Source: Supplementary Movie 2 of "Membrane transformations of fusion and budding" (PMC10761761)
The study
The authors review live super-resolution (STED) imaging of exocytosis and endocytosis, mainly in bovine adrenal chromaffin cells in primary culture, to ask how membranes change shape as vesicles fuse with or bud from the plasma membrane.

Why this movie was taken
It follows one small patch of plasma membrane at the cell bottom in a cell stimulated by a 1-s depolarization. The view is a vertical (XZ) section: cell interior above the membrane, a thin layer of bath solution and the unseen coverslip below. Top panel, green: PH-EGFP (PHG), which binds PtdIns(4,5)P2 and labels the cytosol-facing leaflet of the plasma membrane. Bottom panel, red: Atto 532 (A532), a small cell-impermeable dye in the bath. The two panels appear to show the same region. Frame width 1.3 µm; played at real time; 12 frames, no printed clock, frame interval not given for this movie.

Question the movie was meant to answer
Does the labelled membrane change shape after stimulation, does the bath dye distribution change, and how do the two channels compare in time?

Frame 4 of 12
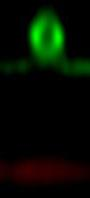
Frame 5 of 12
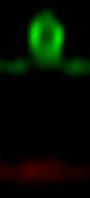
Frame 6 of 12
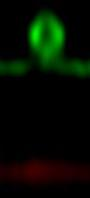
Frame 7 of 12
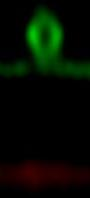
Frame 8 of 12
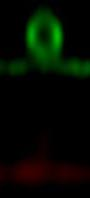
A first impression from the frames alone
PtdIns(4,5)P2 probe coats the vesicle four to five frames before bath dye enters. Seen: PH-EGFP outlines the whole vesicle from frame 4, A532 is undetectable in the lumen in frames 4-7, faint in frame 8 and strong in frame 9. Known: hemifused vesicles can share their cytosolic leaflet with the plasma membrane while excluding dye. Inference: a lasting hemifused stage preceded pore opening. A pore too narrow for dye, or local PtdIns(4,5)P2 synthesis on a docked vesicle, would give the same order. The intermediate is unusually well separated from its outcome.

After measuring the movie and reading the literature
Vesicle joins membrane before bath dye enters
In the one event filmed, a vesicle takes up the cell membrane's inner-face label about four movie frames before bath dye is detectable inside it, which is the half-fused-then-fully-fused sequence the movie was published to show.

What is untested comes first. This movie has no proton, cargo or outer-leaflet probe, no FRAP and no frame interval, so it cannot by itself separate hemi-fusion (facing leaflets merged, no pore) from a pore too narrow for the dye.

What is seen is one event. The green membrane is flat in frames 1-3, and a complete ring stands on it in frame 4. In the lumen window of the red panel no pixel is above zero in frames 1-7. Frame 8 has a faint funnel rising from the bath (maximum 10), frame 9 reaches 191, and frames 10-12 saturate. As a share of frame 11 the lumen goes 0, 0.67, 51, 90% over frames 7-10. The red background is clipped to zero, so 'undetectable' is the right word.

The five other movies opened are useful controls. Ring and dye appear in the same frame in 3 of 3 full-fusion movies (3, 4 and 5), so a fixed channel delay is rejected. Movie 1, the hemi-fusion example, stays empty of dye for 16 frames. In Movie 4 dye is still visible after the shrinking ring loses its resolved hole. Movie 8 shows a slow endocytic dome with dye beneath it, unlike the single-frame appearance here. Delayed dye entry is found in 0 of these 5.

Some measurements go against a simple reading. At frame 4 the membrane shifts ~60 nm and flank green falls to 0.39 and 0.65, which would fit a profile moving into the plane. The bath pattern keeps its usual correlation across that step (0.89), and flank green also falls at ring appearance in Movies 1 and 4, but not in Movie 5 and only on one side in Movie 3. A plane shift is neither shown nor excluded.

Hemi-fusion followed by full fusion remains the best account, at about 0.75. It leans on the source's statement that such profiles exclude protons and outer-leaflet probes, which was measured elsewhere.

None of this is new. The movie's legend states the order and names it hemi-to-full fusion. Figure 2bII shows it at +1 and +10 s, and Figure 6 includes the stage in its model. The text gives its frequency and a delay of ~0.1-26 s. A review that I opened describes the hemi-fused profile from the same experiment. The original 2016 study is not open.

One remainder: the ring widens and its lumen clears as dye enters, then narrows in frame 12. It is one event, with drift and a cropped top, and the source already describes enlarging profiles.

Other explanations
1. Open pore too narrow for A532: seen data fit equally well; only the source's H+ result speaks against it, and for the class, not this event. About 0.12. 2. Existing profile moving into the XZ plane at frame 4, or an earlier fused and re-closed vesicle: for, the ~60 nm shift and flank green x0.39/x0.65. Against, the lateral pattern of the bath band keeps its usual correlation across that step (0.89; other steps 0.83-0.96), and flank green also drops when the ring appears in Movie 1 (0.67/0.69) and Movie 4 (0.67/0.88), but not on both sides in Movie 3 (1.52/0.68) or in Movie 5 (1.25/1.30). The green flank pattern itself is too unsteady to test plane position (correlations -0.84 to 1.0). Not excluded. About 0.06. 3. PtdIns(4,5)P2 made locally on a docked vesicle: would have to coat the whole vesicle within one frame of unknown length; an inert inner-leaflet probe is needed; untested. About 0.04. 4. Clipped display hiding dye in frames 4-7: frame 8 shows that ~1% of final signal is displayed, and the jump to 51% in frame 9 would remain. About 0.02. 5. Fusion and re-closure between frames: would normally trap dye. About 0.01.

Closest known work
PMC10761761 (opened, the source): the same movie, order and interpretation; nothing is left as new. PMC9444071 (passages opened): review of the same 2016 experiment, dye-impermeable hemi-fused profile in chromaffin and pancreatic beta cells; same state, and its Fig. 2B description shows hemi-fusion without the later dye entry. Zhao et al., Nature 2016 (Ref. 39; tried as PMC4930626, not in the open collection): original data, known here only through the source and review. PMC5374201 (abstract only): SNARE-mediated hemifusion between giant vesicles, arrested by myricetin; in vitro. Shin et al., Cell 2018 (tried as PMC5935532, not open).

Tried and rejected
General channel delay: rejected by zero lag in 3 of 3 full-fusion movies. Dye hidden by small size: argued against by Movie 4 frames 15-18. Green bleed into red: lower panel is exactly zero in the lumen in frames 4-7; red traces in the upper panel are compression residue. Bath dye change as cause: band ratio between frames 0.87-1.19 throughout. Plane jump at frame 4: tested, not shown and not excluded. Slow endocytic dome: none seen (a check for comparison). Ring swelling as a new finding: n = 1, confounded, reverses in frame 12.

